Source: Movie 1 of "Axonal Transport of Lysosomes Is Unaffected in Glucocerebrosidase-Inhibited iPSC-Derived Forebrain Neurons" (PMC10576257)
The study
The authors treat human iPSC-derived forebrain neurons (healthy male donor) with Conduritol B Epoxide (CBE), an inhibitor of the lysosomal enzyme glucocerebrosidase, and examine organelle transport in axons and lysosomal rupture.

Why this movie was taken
It compares untreated and CBE-treated axons (100 µM for 10 days). Neurons were transfected at 54 days in vitro with LAMP1-eGFP, which marks lysosomes and also late endosomes and autophagosomes, and were imaged live about 24 h later by widefield fluorescence (63× lens), roughly 150–200 µm from the cell body. Greyscale; bright spots are LAMP1-eGFP signal. Top panel: control; bottom panel: + CBE. Labels in the top panel mark proximal (cell-body side) at left and distal at right; the bottom panel has no such labels. Scale bar 10 µm. The caption gives 1.25 frames/s, a 20-s recording and 1× playback, but the methods give 0.75-s intervals for 120 s and the file's frame count does not settle it, so real duration is uncertain. No clock is printed.

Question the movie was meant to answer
How do LAMP1-eGFP vesicles behave along the axon in control and CBE-treated neurons, and do the two differ?

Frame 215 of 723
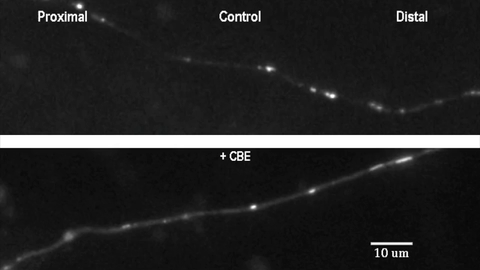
Each panel shows a stretch of one human forebrain axon, a thin process that must keep its membrane turnover supplied over long distances. LAMP1-eGFP sits in the limiting membrane of lysosomes, late endosomes and autophagosome-derived organelles, so each spot is one such carrier or an unresolved group. In axons generally, microtubules point their plus ends distally; kinesins carry these organelles outward and dynein returns them toward the soma, where most degradation is completed. CBE blocks glucocerebrosidase, so glucosylceramide should build up in lysosomes; the experiment asks whether ten days of this alters their traffic.

At this moment both axons carry LAMP1 organelles along their length. The control axon holds discrete puncta, several paired or clustered in its middle and distal part, with long, nearly empty stretches between. The CBE axon has compact spots plus two streaks several micrometres long, which could be tubular organelles, rows of vesicles or carriers that moved during the exposure. Its shaft also glows more continuously, perhaps from LAMP1 in the plasma membrane or small unresolved carriers, though expression differs between transfected cells. A single frame cannot show which organelles are moving, and the CBE axon's polarity is unlabelled, so no transport defect can be inferred yet.

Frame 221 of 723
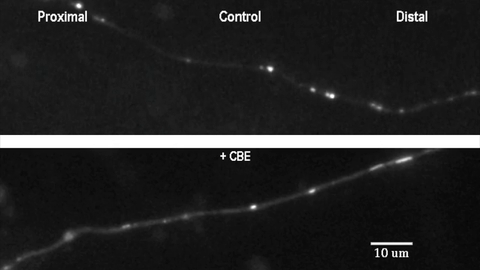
The control axon redistributes a few small LAMP1 organelles while its brightest ones hold their place. In its distal part, a faint, slightly elongated spot gives way to two dimmer spots, one about 3 µm farther toward the tip and one about 1 µm nearer the soma. The simplest reading is that two unresolved carriers separated, probably one pulled outward by kinesin and the other drawn back by dynein or nearly paused. A carrier arriving from the neighbouring distal group would look similar, so identity and direction remain uncertain. Another faint spot now sits just on the soma side of a proximal punctum. The bright mid-axon organelles barely shift, so they are probably paused or tethered.

The CBE axon tells us nothing new yet, because its panel still shows the opening image. Its two streaks therefore remain open to every reading: tubules, rows of vesicles, or carriers blurred by their own movement. No transport defect can be inferred.

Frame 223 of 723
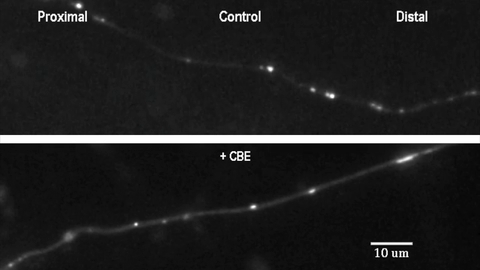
The CBE axon has kept some LAMP1 organelles in place while others have moved or left, so its traffic is not wholly arrested. Two compact mid-axon spots and the material in a swelling hold position and are probably paused or tethered. The shorter of the two streaks has vanished, while the longer one persists, lengthens slightly and gains roughly the signal that disappeared, so the short streak probably slid onto it as a moving carrier. A compact spot now lies about 2 µm from where a fainter elongated one was. Motor-driven carriers would explain both changes, though identities cannot be traced through one step.

The image border shifts here, but the stationary organelles stay aligned, so this looks like the panel's first ordinary refresh rather than a cut. The lost streak may owe part of its length to movement during the exposure; the persisting one is more probably a tubule or a row of paused vesicles.

The control organelles do not visibly move, but their panel is not refreshed in this interval. This is no evidence of a difference between the axons.

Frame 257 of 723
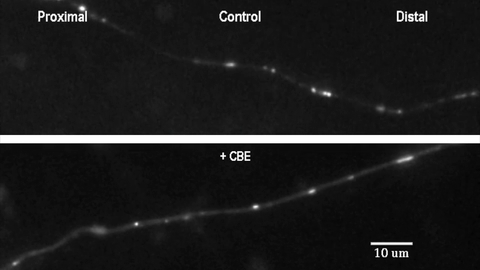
Both axons are now plainly transporting LAMP1 organelles, in both directions, alongside others that stay put. In the control, the bright mid-axon spot resolves into several carriers, so it was neither single nor tethered. Its brightest member first steps about 3 µm tipward, then reverses, runs about 9 µm toward the soma, pauses and resumes, ending about 10 µm soma-ward of its start and stretched along the axon, while two dimmer carriers stay behind. Kinesin and dynein probably act on this one organelle, with dynein prevailing. Farther out, a faint carrier leaves the distal group, passes the spot beyond the bend and runs about 15 µm farther tipward, consistent with kinesin.

In the CBE axon, three compact spots and the long streak barely shift, so that streak is probably a tubule or stalled row. An elongated carrier, probably the shorter streak, emerges beyond it and leaves. The swelling's cargo, paused until now, travels about 7 µm and stays broad, which could reflect large cargo or a wide or slightly defocused stretch of axon. A small carrier moves the opposite way. CBE has not abolished transport here.

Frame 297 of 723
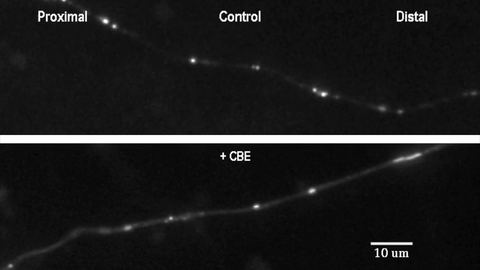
Both axons move LAMP1 organelles in stop-and-go runs, with pauses separating bursts of motor-driven travel. In the control, the soma-bound carrier covers about 9 µm in two steps. It elongates when moving and rounds up when paused, and the two dimmer carriers it left behind now follow about 3 µm. Meanwhile the brightest proximal organelle, long stationary, runs about 6 µm distally, so a pause need not mean tethering. The distal-bend organelles stay put.

In the CBE axon, a bright carrier comes in and halts over the stationary streak. Their combined signal then stretches to about 6–7 µm in two segments, probably because one slid past the other; fusion cannot be established. A small carrier travels the same way and joins a stationary spot, at least optically. The swelling's cargo moves about 7 µm the opposite way, compacting as the bulge flattens. The spot ahead of it advances about 8 µm, correcting my impression that it was stationary. CBE clearly leaves bidirectional transport operating here; without reliable timing, slower or less frequent movement remains untested.

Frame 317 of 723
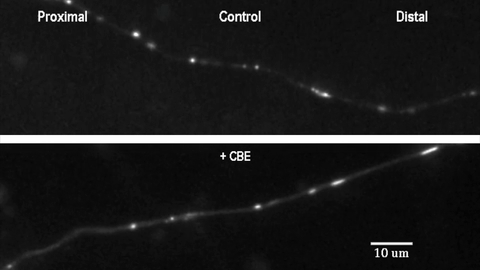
Carriers that had overlapped now separate, so both axons behave like crowded two-way tracks on which organelles pass or travel together. In the CBE axon, the two-segment signal comes apart: the bright carrier continues in the direction it was already travelling, for about 16 µm, elongating during runs and rounding up between them. The streak shifts about 4–5 µm the other way, keeping its length. This supports passing rather than lasting fusion, and corrects my view of the streak as stalled; it is probably a motor-driven tubule or tight train. A fainter carrier also leaves a mid-axon spot, which dims as it goes, so that association was probably overlap too.

In the control, the bright proximal carrier and its neighbour move tipward together, merge optically on the way, then separate, each covering roughly 8–10 µm in all, consistent with kinesin. One distal-bend organelle moves about 3 µm tipward while its neighbour stays. Long runs thus persist after CBE; pause frequency and speed remain unmeasured.

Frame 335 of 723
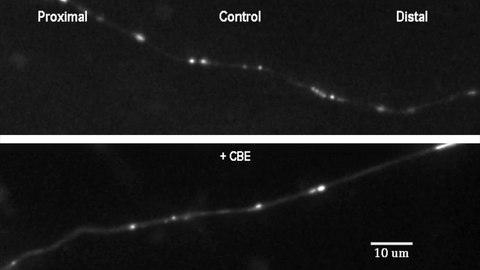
Carriers in both axons keep catching up, overlapping and separating. In the control, a dim proximal carrier runs about 10 µm distally and merges optically with a stationary bright organelle. Two spots then separate, one about 2.5 µm farther tipward. Probably the newcomer slid past, though it could have stopped while the resident left. The mid-axon cluster spreads into a row of at least four or five carriers as its brightest member shifts about 1.5–2 µm distally behind a fainter one, consistent with kinesin acting on individual vesicles.

In the CBE axon, the bright carrier that had passed the streak moves another 4 µm or so, then shortens into a compact spot and halts about 2 µm from a stationary organelle. Its length therefore changes with its motion, so the elongation during runs may be partly blur within each exposure. The streak behaves differently: it advances the opposite way toward the edge of the imaged stretch in small steps and stays elongated, as it did while paused, so it is probably a genuine tubule or tight train of vesicles.

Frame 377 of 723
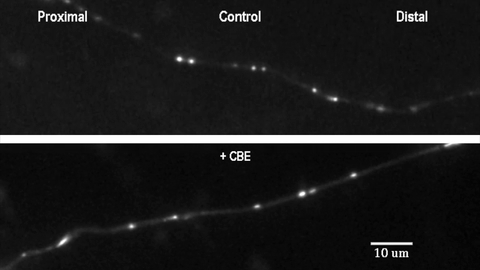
LAMP1 carriers in both axons resume long runs after pauses, trading places along the shaft. In the control, the bright proximal carrier runs about 11 µm tipward, with a pause, and halts behind a stationary spot. The spot just ahead of that resident meanwhile stretches and runs about 15 µm to join the next group, so the similar-looking bright pair has a new member. The mid-axon row condenses as some carriers slide tipward and overlap its brightest member; a faint one creeps about 7 µm toward the bend, gradually rather than in a burst. All this fits kinesin.

In the CBE axon, the bright compact carrier that had halted slides past its stationary neighbour and pauses about 2–3 µm beyond it, so meeting did not trap it. Another carrier follows in the same direction for about 20 µm. From the opposite end, a faint carrier runs over 20 µm, and a large elongated one enters behind it, advancing steadily. CBE thus still permits long runs by large and small cargo, although unlabelled polarity leaves the motor unassigned.

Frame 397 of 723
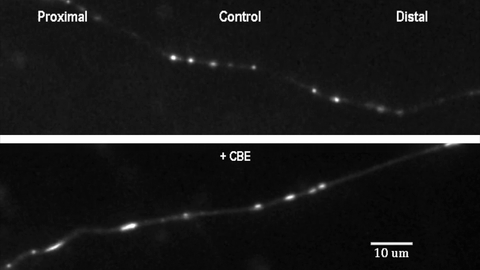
Soma-ward travel now dominates among the brighter mobile carriers of the control axon, as expected when dynein is the driving motor. A mid-axon carrier overlaps the faint organelle behind it, emerges beyond it and covers about 9–10 µm in steps. Its former neighbour shifts about 2–3 µm the same way into the vacated place, so the spot seen there is now a different organelle. A carrier beyond the distal bend retreats about 3 µm, while a faint one probably runs tipward to the bright proximal pair, so traffic remains bidirectional.

In the CBE axon, the large elongated carrier advances about 16 µm without pausing, 5–6 µm in each successive image, and overlaps a stationary spot. Its signal is slim before the bend, broadens to about 1.5 µm just past it and narrows again, so the width follows its place on the axon. A second elongated carrier follows. Against this flow, one compact carrier moves about 8 µm to join the bright pair, and the pair's brighter member restarts, going about 3 µm. Large cargo can therefore travel far after CBE, although its internal load and motor remain unknown.

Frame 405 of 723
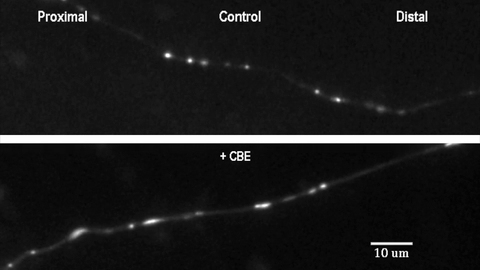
The large carriers in the CBE axon keep travelling along a shaft that still holds stationary organelles. The leading elongated carrier advances about 5–6 µm and exposes the compact spot it had overlapped, which supports passing rather than fusion or capture. The second covers about 7 µm to the bend, where its signal broadens from about 0.8 to 1.3 µm. The leading carrier also broadened in this stretch and is slim again beyond it, so the axon here is probably wider or slightly out of focus, rather than being stretched by cargo. Against this flow, the brighter mid-axon organelle probably runs about 5 µm to overlap its neighbour, leaving a faint remnant that may be another carrier or a piece pulled away.

In the control, several carriers drift soma-ward by 1–2 µm, consistent with dynein, while the organelle between them stays put. One pauses after its first step and others continue. A spot before the distal bend shifts slightly tipward.

The CBE panel refreshes only once here and the control twice, so these unequal distances are not evidence of unequal speed.

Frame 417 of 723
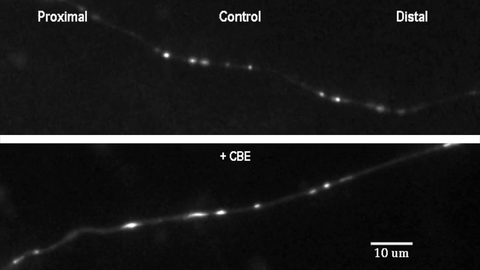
Large cargo and smaller organelles pass in opposite directions along the CBE axon, so the thin shaft still works as a two-way track. The leading elongated carrier advances about 11 µm and the follower about 12 µm, each in two steps. The follower leaves the bend and overlaps the compact stationary organelle that its predecessor passed. Its signal narrows from about 1.3 to 1 µm as it goes, repeating what the leader did, so the broad appearance belongs to that stretch of axon more than to the cargo.

Against them, the overlapped mid-axon pair separates: one carrier runs roughly 9–10 µm toward the oncoming cargo, while a compact one stays nearby. The overlap was therefore transient, not stable fusion. A faint carrier probably passes the bright pair and emerges beyond it, travelling with the large cargo.

In the control, several organelles creep tipward by only about 1 µm, consistent with kinesin briefly prevailing or weakly engaged motors. A faint carrier emerges about 2.5 µm on the soma side of the bright proximal organelle, probably carried by dynein, while the bright distal organelle stays put.

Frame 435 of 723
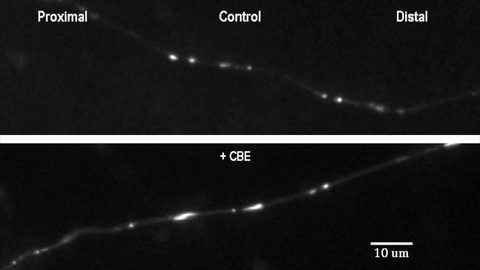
Large cargo in the CBE axon clears the carriers it meets head-on. In two steps, the leading elongated carrier passes the compact one coming toward it, then covers about 13 µm in all to overlap a spot that had held still. A faint dot appears about 5 µm behind it: either that spot, displaced the other way, or membrane left behind. The follower also advances about 13 µm, uncovering the stationary organelle, which again favours passing over fusion. It brightens and bends into a slight S as the oncoming carrier reaches it, probably two cargoes squeezing side by side. A third, fainter carrier trails toward the bend, and a faint streak ahead travels about 13 µm, so most traffic now runs one way, probably on one motor type.

In the control, one mid-axon carrier steps about 5 µm tipward, consistent with kinesin, to a faint neighbour. The bright proximal organelle later elongates and shifts about 1.5 µm tipward, while the organelle between them stays put.

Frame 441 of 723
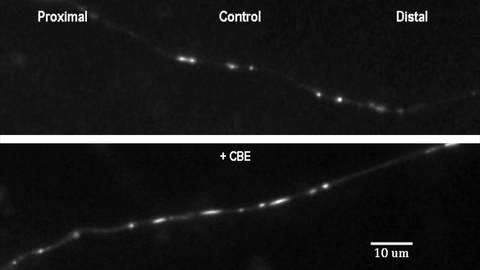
The two carriers that met head-on in the CBE axon have cleared each other, so the thin shaft lets large cargo pass oncoming traffic. The bright S resolves into the follower, about 6 µm farther on, and a shorter elongated carrier about 6 µm back the other way. Faint material between them could be small carriers or membrane left behind. Each is slimmer and dimmer than the S, supporting overlap rather than fusion.

The leading cargo also moves about 6 µm and uncovers a compact spot, probably the stationary one. The faint dot behind it is therefore probably not that spot displaced backward, as I had suggested, but a separate carrier or fragment; it now shifts about 2 µm the same way. The faint streak ahead runs about 7 µm, while the bright pair stays put.

In the control, the bright proximal organelle slides about 2 µm tipward against its stationary neighbour, and a mid-axon carrier shifts about 1.5 µm tipward, consistent with kinesin. One distal carrier backs about 1 µm toward the soma. Each panel updates just once here, so these distances give no comparison of speed.

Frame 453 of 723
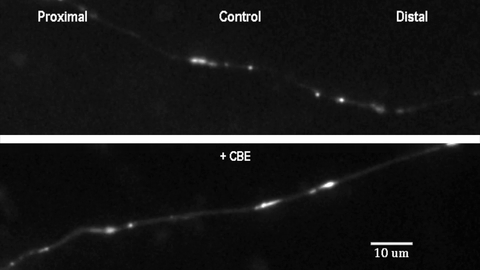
Large cargo in the CBE axon now passes resident organelles one after another, so these meetings slow it little, if at all. In two steps the leading elongated carrier covers about 12 µm, first reaching the dimmer member of the bright pair, then leaving it visible behind and overlapping the brighter one. The follower advances about 14 µm onto the compact stationary organelle. Against them, the short carrier that had cleared the follower covers about 12 µm, brightening over a stationary spot and then uncovering it, which again favours overlap over fusion. It probably now meets the third, fainter carrier, since the bend's bulge has flattened and a tail lies beside it.

In the control, the bright proximal organelle moves about 2.5 µm tipward onto its neighbour, and their signals collapse into one brilliant spot, then spread into a row. That brief union was probably overlap too. The next carrier tipward also breaks up: some of it probably moves about 4 µm soma-ward, consistent with dynein, leaving a faint spot behind. The more distal organelles barely shift.

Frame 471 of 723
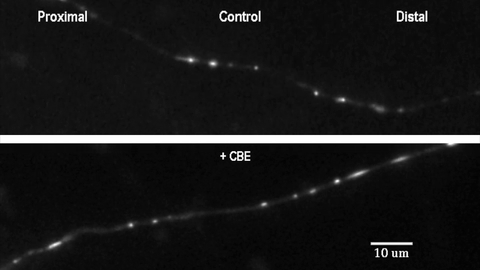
The CBE axon now carries a convoy of LAMP1 organelles past resident ones without trapping any of the large cargo. In three successive updates the leading elongated carrier covers about 18 µm and uncovers the bright pair's brighter member. The follower covers about 22 µm, passes both members, and narrows the gap between the two large carriers. The brighter resident shifts only 1–2 µm the same way, perhaps nudged or briefly motor-driven. A small carrier emerges from the compact stationary spot and trails them by several micrometres. Near the bend, the third, fainter carrier separates from the oncoming short one, confirming that they met, and passes a stationary spot. The short one runs about 14 µm the other way, broad and rounded within the bend but slim once past it, so its width too depends on place.

In the control, the bright proximal row resolves into separate organelles, supporting overlap over fusion. The brightest, having passed its stationary neighbour, goes about 3 µm farther tipward, consistent with kinesin. Another stretches about 3 µm soma-ward, consistent with dynein, while smaller neighbours creep about 1 µm tipward.

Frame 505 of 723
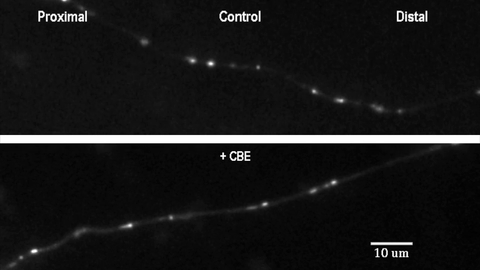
The CBE axon clears its two large carriers out of the imaged stretch, while smaller LAMP1 organelles keep following the same way. The follower covers about 20 µm in similar steps before leaving, and the resident pair barely shifts. A trailing small carrier overlaps the dimmer resident and then emerges between the pair; another runs about 25 µm, drawing up just short of the compact stationary spot. More probably stream through the bend, some perhaps previously hidden by the short oncoming carrier. That carrier moves about 5 µm the other way, then rounds up and halts, so opposing traffic is stopping even as the main flow continues.

In the control, a faint carrier leaves the bright proximal organelle, runs about 9 µm soma-ward and pauses, consistent with dynein. The stretching I described was therefore probably a separating carrier, most likely one that had been moving soma-ward through the bright row, although fission remains possible. The next bright organelle shuttles about 2 µm soma-ward and partly back, perhaps under opposing motors. Distal organelles stay nearly still.

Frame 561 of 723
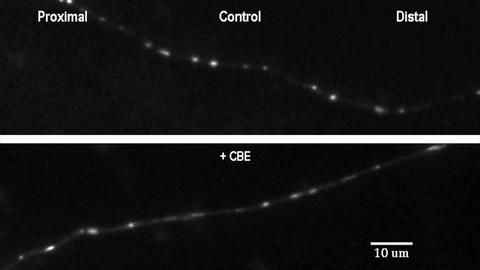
Long-paused LAMP1 organelles in the CBE axon restart, so the brighter resident was paused rather than permanently anchored. It moves about 8 µm with the main flow after the trailing small carrier catches up with it; then an elongated carrier leaves the site and covers another 16 µm or so toward the edge. The dot left behind is only as bright as that small carrier, and creeps on the same way, so probably the resident ran, perhaps together with a streak arriving behind it. The dimmer resident stays put. Another small carrier passes the compact stationary spot, and a new large carrier enters, passes the halted short one, travels about 14 µm and pauses just beyond the bend. The short carrier, after its long halt, creeps about 4 µm with the main flow, reversing its earlier direction; a motor switch is the likely cause.

In the control, an elongated carrier enters from the soma side, runs about 16 µm tipward and probably overtakes the paused faint one, consistent with kinesin. Before the distal bend, neighbouring organelles overlap briefly and then part by about 5 µm, either passing or reversing. Long runs and pauses thus occur in both axons.

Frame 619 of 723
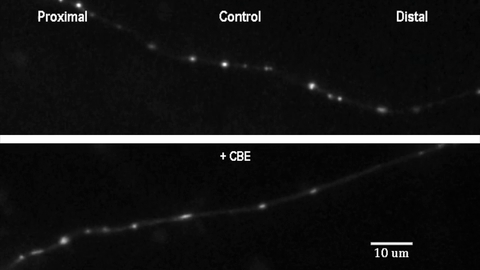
LAMP1 carriers in both axons keep passing resident organelles, but the time spent at each meeting varies. In the CBE axon, the short carrier that had reversed creeps about 4 µm more into the bend, broadens and stops. The large carrier ahead of it moves on from its pause and narrows to a slim, bright form, so the two need not have exchanged places. It slows over the compact stationary organelle, emerges beyond it and runs about 13 µm, so the encounter was a pause rather than capture. The broad one stays put while smaller carriers collect around it, and those ahead clear the far stretch.

In the control, an elongated carrier probably passes several residents and travels about 35 µm tipward to the mid-distal cluster, where the first spot brightens by overlap. This fits kinesin, though similar neighbours blur its identity. A small carrier left at its rear, probably the faint one it had overtaken, turns back and runs about 10 µm soma-ward, then edges tipward again, so reversal occurs in the control too. A bright resident shifts about 2.5 µm tipward, and the next bright spot in the cluster resolves into two dimmer carriers.

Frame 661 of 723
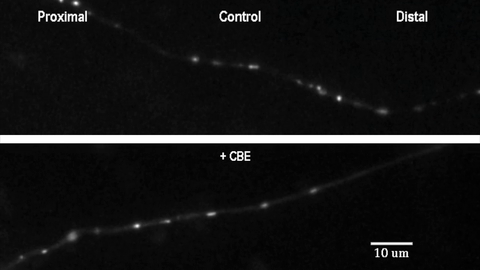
Tipward travel now dominates in the control axon, with long-paused carriers restarting. A proximal carrier holds, then steps about 3–4 µm at a time onto the next resident; a faint spot then appears about 5 µm beyond, probably that carrier having passed. The bright mid-axon resident, nearly still until late, elongates and runs about 7 µm, and the small pair ahead runs about 7–10 µm into the distal cluster. That cluster loosens into several carriers as some shift about 2 µm tipward. All this fits kinesin, while the organelle at the distal bend stays put.

In the CBE axon, the slim carrier advances about 6 µm and then halts on open shaft, about 12 µm short of the next stationary organelle, so a pause needs no visible obstacle. The broad carrier creeps about 2 µm with the main flow and stays rounded within the bend, where other cargo also looked broad. It brightens as a streak reaches it from behind, then smaller carriers emerge ahead; one overlaps and brightens the compact stationary organelle. Another, already ahead, passes that organelle and slows beyond it. Passing explains this best, although budding from the broad organelle is possible.

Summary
Axons need motor-driven carriers to move LAMP1 organelles between distant sites and the soma; in axons generally, kinesin drives tipward runs and dynein soma-ward ones. Both axons here run two-way, stop-and-go traffic past resident organelles. Times are given as frames, since real duration is uncertain.

In the control, mostly compact carriers run both ways: soma-ward from the mid-axon cluster after a brief tipward step (frames 223–297), tipward from the proximal spots (257–377), with mixed small steps and shuttling through 505. An elongated carrier runs about 16 µm tipward by 561 and about 35 µm more by 619, while a smaller one turns back; tipward runs dominate by 661.

In the CBE axon, a bright carrier passes a persistent streak, then compacts and halts; the streak moves off the other way, still elongated (257–335). Large elongated carriers then run steadily, about 5–7 µm per image, past residents and oncoming carriers (357–471), leaving by 505. A long-paused resident probably restarts by 561, and a carrier that reversed stays broad at the bend by 661. Overlapping carriers usually separate, favouring passing over fusion.

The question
The movie answers this partly. It shows clearly that LAMP1 vesicles in both axons pause, restart and move both ways, so CBE did not abolish transport in this axon (257, 317, 405–471). The longest steps are similar: up to about 7 µm per image in the control and 6–8 µm in the CBE axon. The examples look different in other ways: the CBE axon carries more bright, elongated cargo and, after about 357, long runs mostly in one direction, whereas the control shows mainly compact carriers and many short steps. Whether CBE causes this is not shown. There is one axon per condition, expression may differ, and CBE polarity is unlabelled. Each panel refreshes steadily, so long pauses are real, but the interval is unsure: at the stated 0.75–0.8 s, these steps would mean 7–9 µm/s, well above the roughly 1–2.4 µm/s reported for axonal LAMP1 (PMC9718525). Absolute speeds and anterograde–retrograde balance therefore cannot be compared, and lysosomal rupture is not tested.

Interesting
Cargo in the CBE axon looks broad only around the bend, about 1.3–1.8 µm across, while the same carriers are about 0.8–1 µm on either side (377–417, 451–471, 561–661). This argues against swollen organelles distending the shaft wherever they go. The bend may be a wider segment, or slightly out of focus; which one is a guess. Three-dimensional imaging with a membrane label, or correlative electron microscopy, would test it.

Bright, elongated CBE carriers travel as a loose convoy, passing residents and oncoming cargo (405–471). They might share a favourable microtubule track or arrive as a burst from upstream. Much of their length could be blur, since other carriers round up when they stop. Passing is well supported; coordination is a guess. Two-colour photoactivation, shorter exposures and comparison of arrival intervals with random expectation would help.

Carriers reverse in both axons: the brightest control mid-axon carrier (223–257) and the short CBE carrier, which halts and then creeps back (471–619). Motor switching or release from a tether could explain this. I am fairly sure of both reversals because each can be followed image by image, but not of the cause. Single-organelle photoconversion with fast imaging, then acute dynein or kinesin inhibition, could distinguish these.

